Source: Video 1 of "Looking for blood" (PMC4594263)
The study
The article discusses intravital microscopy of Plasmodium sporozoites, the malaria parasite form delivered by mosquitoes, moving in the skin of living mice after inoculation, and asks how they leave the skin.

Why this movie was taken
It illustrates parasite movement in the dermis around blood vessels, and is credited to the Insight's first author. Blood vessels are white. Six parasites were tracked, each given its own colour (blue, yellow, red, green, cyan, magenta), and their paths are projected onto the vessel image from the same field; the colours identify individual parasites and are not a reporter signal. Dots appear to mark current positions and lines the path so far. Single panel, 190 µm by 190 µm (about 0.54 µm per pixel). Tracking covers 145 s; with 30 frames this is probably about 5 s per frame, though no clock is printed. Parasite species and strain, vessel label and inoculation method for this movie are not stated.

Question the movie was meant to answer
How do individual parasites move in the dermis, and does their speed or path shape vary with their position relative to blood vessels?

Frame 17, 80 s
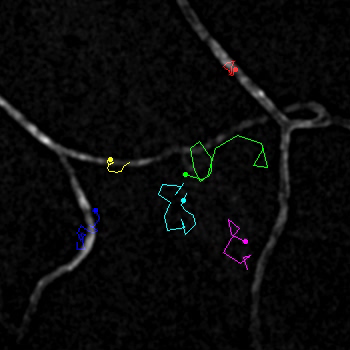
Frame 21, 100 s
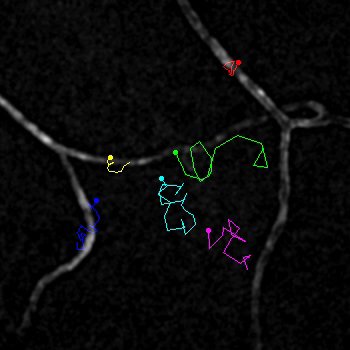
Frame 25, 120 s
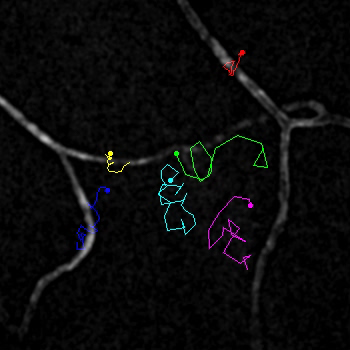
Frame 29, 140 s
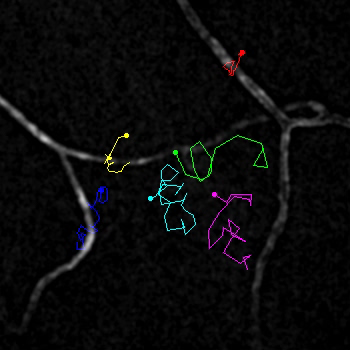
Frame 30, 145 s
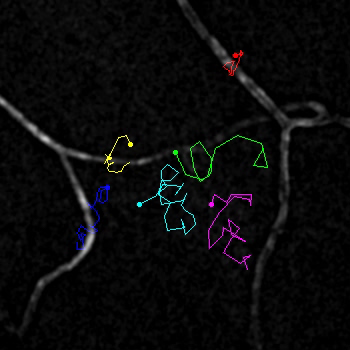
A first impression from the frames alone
Back-and-forth strokes grow for about 30 s, then the parasite escapes along the same axis. Seen: from about 65 to 100 s this sporozoite moves only about 1 µm or less per 5 s step. Its steps then grow to roughly 2-3 µm (100-120 s) and 5-6 µm (120-130 s), followed by an 11 µm escape at 130-135 s. The growth is not perfectly monotonic. The last two shuttles and the escape step lie on nearly the same line, within about 10 degrees by eye, across the capillary. Established: sporozoites on flat substrates can shuttle back and forth over one adhesion site (patch gliding). Inference: the growing strokes could show one persistent adhesion loosening while the motor keeps pulling, or a cell working itself out of a tight perivascular gap. The notes treated the shuttling and the release as separate events. A build-up along the escape axis would make shuttling a precursor of detachment.

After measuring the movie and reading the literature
Vessel-held parasite stirs, then leaves; build-up unproven
One malaria parasite of three beside skin vessels sat almost still, made a few larger back-and-forth moves and then glided away, but the other two left without such growing back-and-forth moves, so there is no support for a general build-up before escape.

The claim that growing back-and-forth strokes announce escape is met by 1 of 3 vessel-associated parasites, one event. The decisive tests, faster imaging with the cell outline and many aligned releases, cannot be run on this movie. The one that can, repetition in the other two parasites, came out against it.

What is seen is real motion of the marker. The yellow parasite moves 0.4-1.35 µm per step from 65 to 100 s, then 2.35, 0.74, 3.36, 3.05, 6.06 and 4.67 µm, then leaves with an 11.27 µm step. The adjacent vessel does not shift. The last two strokes and the escape agree within 10 degrees, but earlier growing strokes lie about 62-72 degrees away, so the track makes an X. Only two turns are full reversals with both steps at least 2 µm. A similarly ordered run appears somewhere in 45% of shuffles of the same steps, though in only 3% at the chosen position. One collinear triplet in 45 is near chance (my estimate). An earlier 3 µm out-and-back led to stillness, not escape.

Blue leaves its vessel after steps that do not grow and on an unrelated axis. Red's last small steps do rise and its exit roughly continues them, a partial likeness, but it does not reverse.

The account I keep is modest: near-arrest beside the vessel, then a return to ordinary gliding speed, with a few unresolved reversals between. I first proposed coarsely sampled circling. That model does yield reversals and, for a helix, often collinear steps. However, steady circling almost never yields the quiet phase or the one-sided position, so it cannot explain the whole sequence. Circling, shuttling over an adhesion, freeing from a gap and inconsistent marker placement all remain untested as the cause of the last strokes, because the body and its depth are hidden.

The Insight plots the track as slow perivascular motility without describing the strokes; its other image is a different field. The nearest opened paper, Formaglio 2023, reports low motility at vessels with turning angles around 0 and 180 degrees, and non-invaders returning to fast motion. Hopp et al. report frequent disengagement; patch gliding and force drops before speed peaks are known in vitro. The established part is thus already known. What remains new is only the alignment of stroke growth and axis with departure, and one track does not support it as a rule.

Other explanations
1. Patch-gliding-like shuttling over one adhesion that loosens until release (reader's idea). About 12%. Seen: two reversals, collinear last strokes and escape. Against: 1 of 3 parasites; axis rotates about 70 degrees; ordering unremarkable (45% of shuffles); an earlier stroke pair without release. Adhesion untested. For: patch gliding is established in vitro.
2. Tracker marking different parts of the curved cell, so the 3-6 µm strokes are tip or centroid switching. About 15%. For: only overlays are visible; the same group later tracked manually on z-projections. Against: cannot produce the 11 µm departure. Untestable without the parasite channel.
3. Working free of a tight gap. About 10%. For: confined for over a minute. Against: axis changes; no tissue structure visible.
4. Constant circling around or beside the vessel through the whole period. About 2%: fails the quiet phase and one-sidedness.
5. Drift or tissue motion. About 1%.

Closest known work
Nearest: PMC10205706 (Formaglio 2023, same first author; passages opened). Same: low-motility state at vessels with turning angles around 0 and 180 degrees; non-invaders return to high motility. Differs: no alignment of stroke length or axis to departure in the passages read. What would be left as new is only that alignment, and it is 1 of 3 here.
PMC4594146 (Hopp 2015; passages opened): slower constrained motion at vessels, extensive circling, frequent disengagement; no shuttling precursor in the passages read.
PMC8557484 (passages opened): patch gliding in vitro, back-and-forth over one adhesion point; not at a vessel, no growth before release in those passages.
PMC12884444 (passages opened): a fall in peak traction force is followed by speed peaks, read as rupture events; in vitro.
PMC3116815 (passages opened): migration in skin and pillar arrays; detachment discussed for tlp(-) sporozoites.
PMC8033530 (searched, no matching words).

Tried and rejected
Tests the reader's claim needs:
- Faster imaging with the body outline; many releases aligned in time; adhesin or actin perturbation: cannot be run here.
- Repeat in other parasites: run, came out against (1 of 3). Blue: rho -0.54 before its 5.4 µm move, and axis differences of 67 and 84 degrees from the previous two steps; its later exit at frames 20-21 (axis 58) also differs from the two steps before it (124, 135). Red: see novel case.
- Chance ordering and collinearity: run, not exceptional once the choice of window is allowed for.
- Drift: rejected.
Tests of my own idea: steady circling was run and failed on the quiet phase and one-sidedness, so I withdrew it as the account of the whole sequence. The simulation in a check used a looser 130 degree threshold; a check replaces it.
Corrected: red does leave its vessel edge (up to about 7 µm), contrary to my first version.
Technical: first script failed; blue's false 9.5 µm jump retracked and checked by eye; spurious magenta values before frame 8 not used; first vessel fit contaminated by marker pixels and refitted.

